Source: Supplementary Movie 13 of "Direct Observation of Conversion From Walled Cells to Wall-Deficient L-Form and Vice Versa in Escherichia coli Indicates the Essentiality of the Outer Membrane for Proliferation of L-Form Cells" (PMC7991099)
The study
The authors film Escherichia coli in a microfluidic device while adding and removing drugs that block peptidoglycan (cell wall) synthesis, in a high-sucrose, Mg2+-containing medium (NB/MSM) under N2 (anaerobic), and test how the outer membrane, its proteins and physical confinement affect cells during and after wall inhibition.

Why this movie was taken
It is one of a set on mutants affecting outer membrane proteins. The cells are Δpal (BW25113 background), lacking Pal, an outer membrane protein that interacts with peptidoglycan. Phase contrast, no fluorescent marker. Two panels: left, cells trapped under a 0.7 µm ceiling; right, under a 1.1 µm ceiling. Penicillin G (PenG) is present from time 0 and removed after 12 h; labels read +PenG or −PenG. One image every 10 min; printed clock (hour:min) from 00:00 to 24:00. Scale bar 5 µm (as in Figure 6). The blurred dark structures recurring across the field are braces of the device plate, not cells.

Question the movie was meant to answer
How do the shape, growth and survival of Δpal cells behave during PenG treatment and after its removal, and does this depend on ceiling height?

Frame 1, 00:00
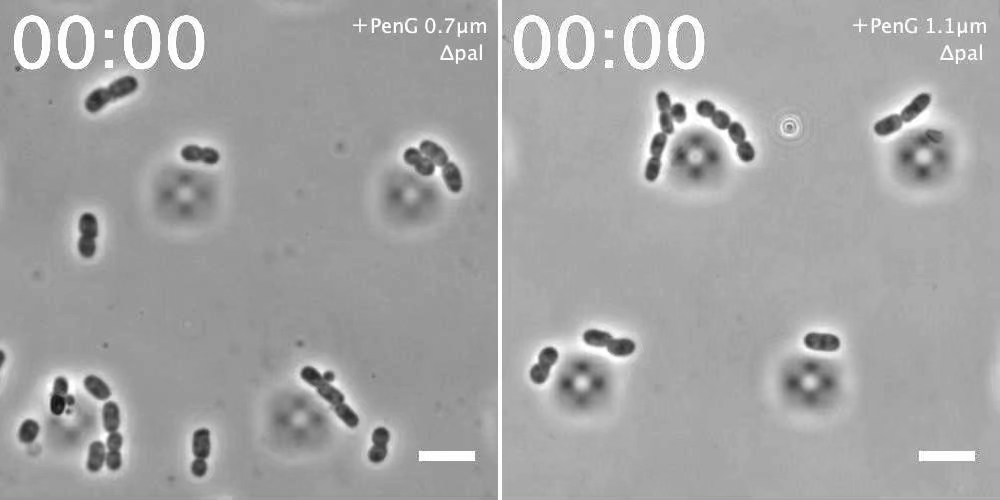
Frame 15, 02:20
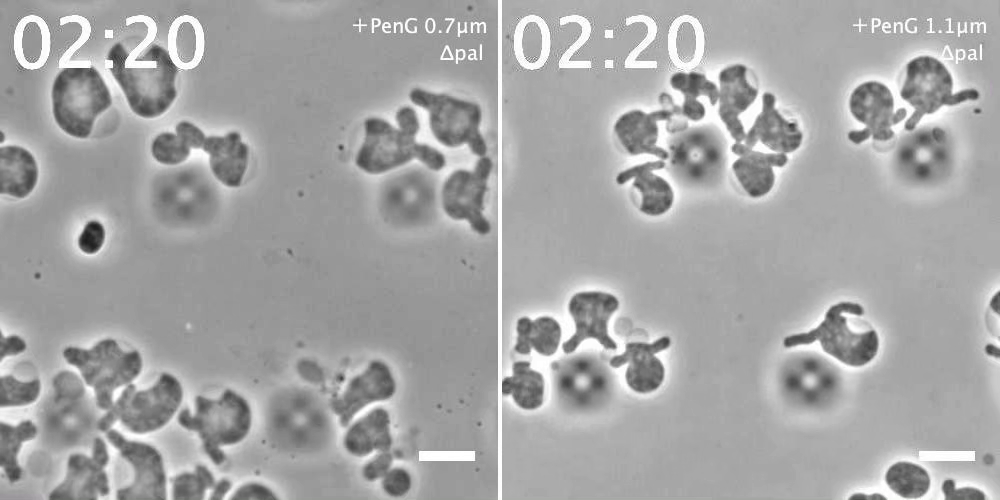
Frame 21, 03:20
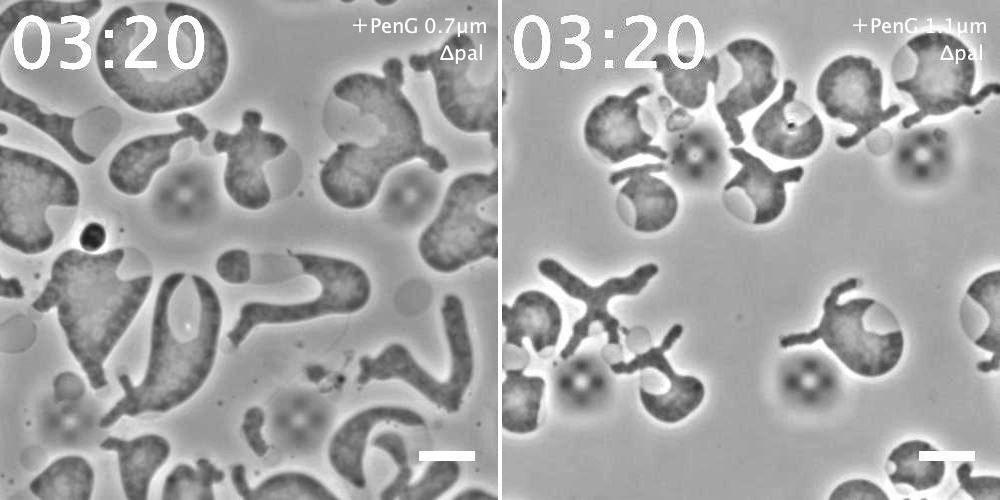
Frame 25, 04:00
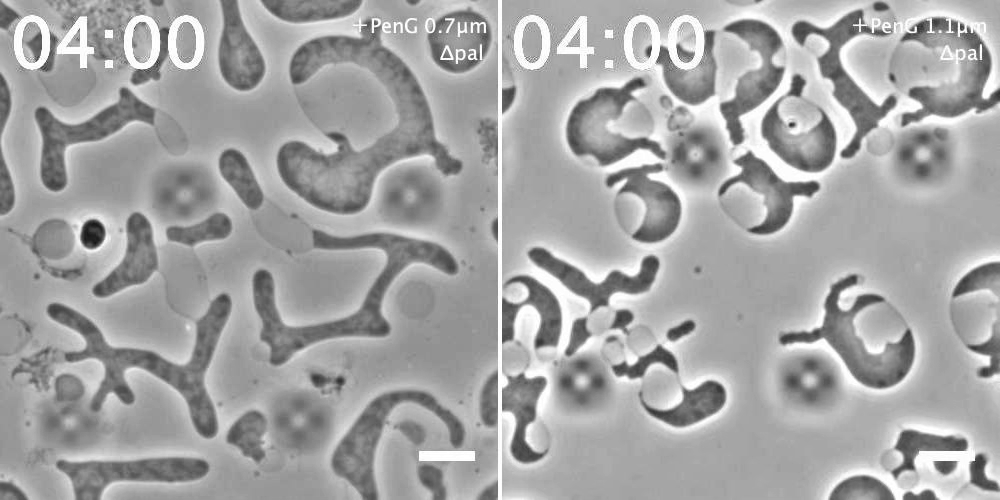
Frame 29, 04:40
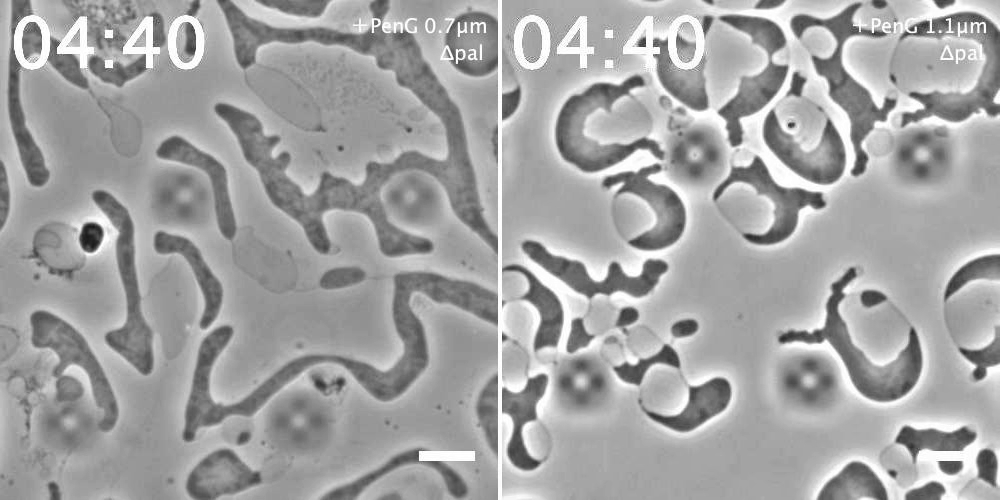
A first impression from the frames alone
One founder rod gives about five wall-deficient pieces, and all of them later show furrows or splits. This cell can be followed almost without ambiguity. In PenG it bulges and sheds a small island at the sac edge (by 04:20). It then loses its left and upper arms (07:10-07:20), and its body splits into a lower piece and a spindle (09:20-09:30). No piece lyses. After washout the island divides (14:20). The two arm pieces merge and are then cut (from about 16:20), the lower piece loses its neck, and the spindle splits (17:40-18:30). Survival of every fragment suggests, by inference, that each very unequal fission delivered a genome, or that a large polyploid cytoplasm makes genome-free pieces unlikely. The notes describe these events separately and not as one loss-free family.

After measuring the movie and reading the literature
One wall-less founder's five fragments survive and split
In one tracked E. coli family, a cell without a proper wall broke into five pieces along its ballooned outer membrane during penicillin; after the drug was removed two of the pieces merged again and the resulting four bodies all split, while 4 of 11 comparable pieces from neighbours were lost.

The genome question that makes this family interesting cannot be tested here: there is no DNA label. What can be tested is the lineage, and it holds for one family.

A single Δpal rod in the 1.1 µm panel bulges at mid-length under penicillin, keeps two arms and forms a pale sac between outer and inner membrane. The cytoplasm thins and breaks along the rim: an island by 04:20, two arms by 07:20, then a lower piece and a spindle by 09:30. The last break is sharp; the joining level goes from 0.71 to 1.17 in one frame.

After the drug leaves at 12:00, the island furrows first. The two arms, apart for about seven hours, touch at 14:10 and are one body at 14:20, with area conserved and the joining level falling from 1.02 to 0.71. That body is cut from 15:50, the lower piece loses its neck, and the spindle is two by about 18:10. So 5 of 5 pieces lasted and, after the merger, 4 of 4 bodies split. The body that bursts next to the island is a neighbour's. Tiny descendants late in the movie were not followed singly.

Completeness is not exceptional: 7 of 11 comparable neighbour pieces also lasted, this founder was picked afterwards, and pieces in one sac share its fate.

Growth is better evidence of working DNA than furrowing, and it is mixed. The island rose from 449 to 793 px after washout without paling, but had paled between 09:50 and 12:00; the shed tip hardly grew, the neck fragment ended smaller, and the lower piece's gain depends on one body at the crowded edge. A large, probably polyploid cytoplasm broken at random explains the family without a delivery mechanism, consistent with DNA-rich giant protoplasts and multinucleoid L-forms cut by resumed septal synthesis. This is inference.

The source paper already says that Δpal cytoplasm divides into small portions inside an intact outer membrane after washout and suggests weak membrane coupling; Figure 6D shows this field. Sampled frames show similar events in ΔompA and lppΔK58, but not in Δlpp and hardly in wild type + PenG. The passages read do not describe the family or the merger. Fusion inside one outer membrane has been proposed, not clearly seen, in Thermosipho. Here it is one event, and a hidden tether cannot be excluded; a membrane dye or photobleaching one arm before contact would decide.

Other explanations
1. Active delivery of a genome to each unequal fragment (about 5%). For: 5 of 5 survived. Against: random partition of many genomes suffices; nothing in phase contrast shows it.
2. Some pieces lacked DNA yet persisted and furrowed (about 22%). For: survival and furrowing do not prove a genome; several pieces grew only 1.0-1.3x, and the tip and neck hardly at all. Against: island growth after washout.
3. Pieces came from neighbours (about 3% for the five pieces). Against: close tracking; the neighbour piece that came alongside the island lysed at 13:20. Late bodies at the bottom edge are less secure.
4. For the arm merger: never fully separate, with a hidden tether (about 30%). For: they met at a point repeatedly, and the gap narrowed slowly before the jump (1.16 at 13:30, 1.08, then 1.02). Against: gap brighter than background for hours, then one 10-min jump to 0.71 with area conserved. True inner-membrane fusion about 65%; overlap in depth about 5%.

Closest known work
Nearest, opened: PMC7991099 (source). Same: cytoplasm divides into small portions inside an intact outer membrane after washout, in this movie. Left as new: one family in which fission happens already under PenG, with 5 of 5 pieces lasting, and one apparent re-merger.
PMC11589767 (opened, passages; E. coli L-forms): Z rings form in L-forms but mostly do not constrict until wall synthesis resumes; septal synthesis then gives oval cells; cites multiple nucleoids. Same furrowing logic; no shared-sac family.
PMC6463199 (opened, passages; E. coli giant protoplasts): large DNA content, return to rods after drug removal, 5.9% of 1441 divided, FtsZ needed. Differs in preparation; no fragment lineage.
PMC5487896 (opened, passages; Thermosipho): several cytoplasms in one ballooned outer membrane, fusion proposed but not clearly shown. Closest to the merger, different organism.
Not opened (abstract only): PMC9430406, fusion between wall-deficient bacteria; PMC5123018, Listeria L-form vesicles and pearling.

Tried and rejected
First crops showed the wrong (0.7 µm) panel and were not used. Neighbour contamination of the five pieces rejected. Duplicated frames and drift checked. Thresholds 0.75 and 0.80 agree on island growth; 0.85 was cut off in the printout. The automatic census swaps labels when pieces touch (it mislabels even the arms), so fates were read from images. The joining-level test was checked on a visible case, the lower/spindle split, which it detects. The automatic scale-bar length (75 px) disagreed with the bar seen in the frames (about 56 px), so areas are left in pixels. Not run: DNA content, membrane continuity (no label), full lineages in other movies.

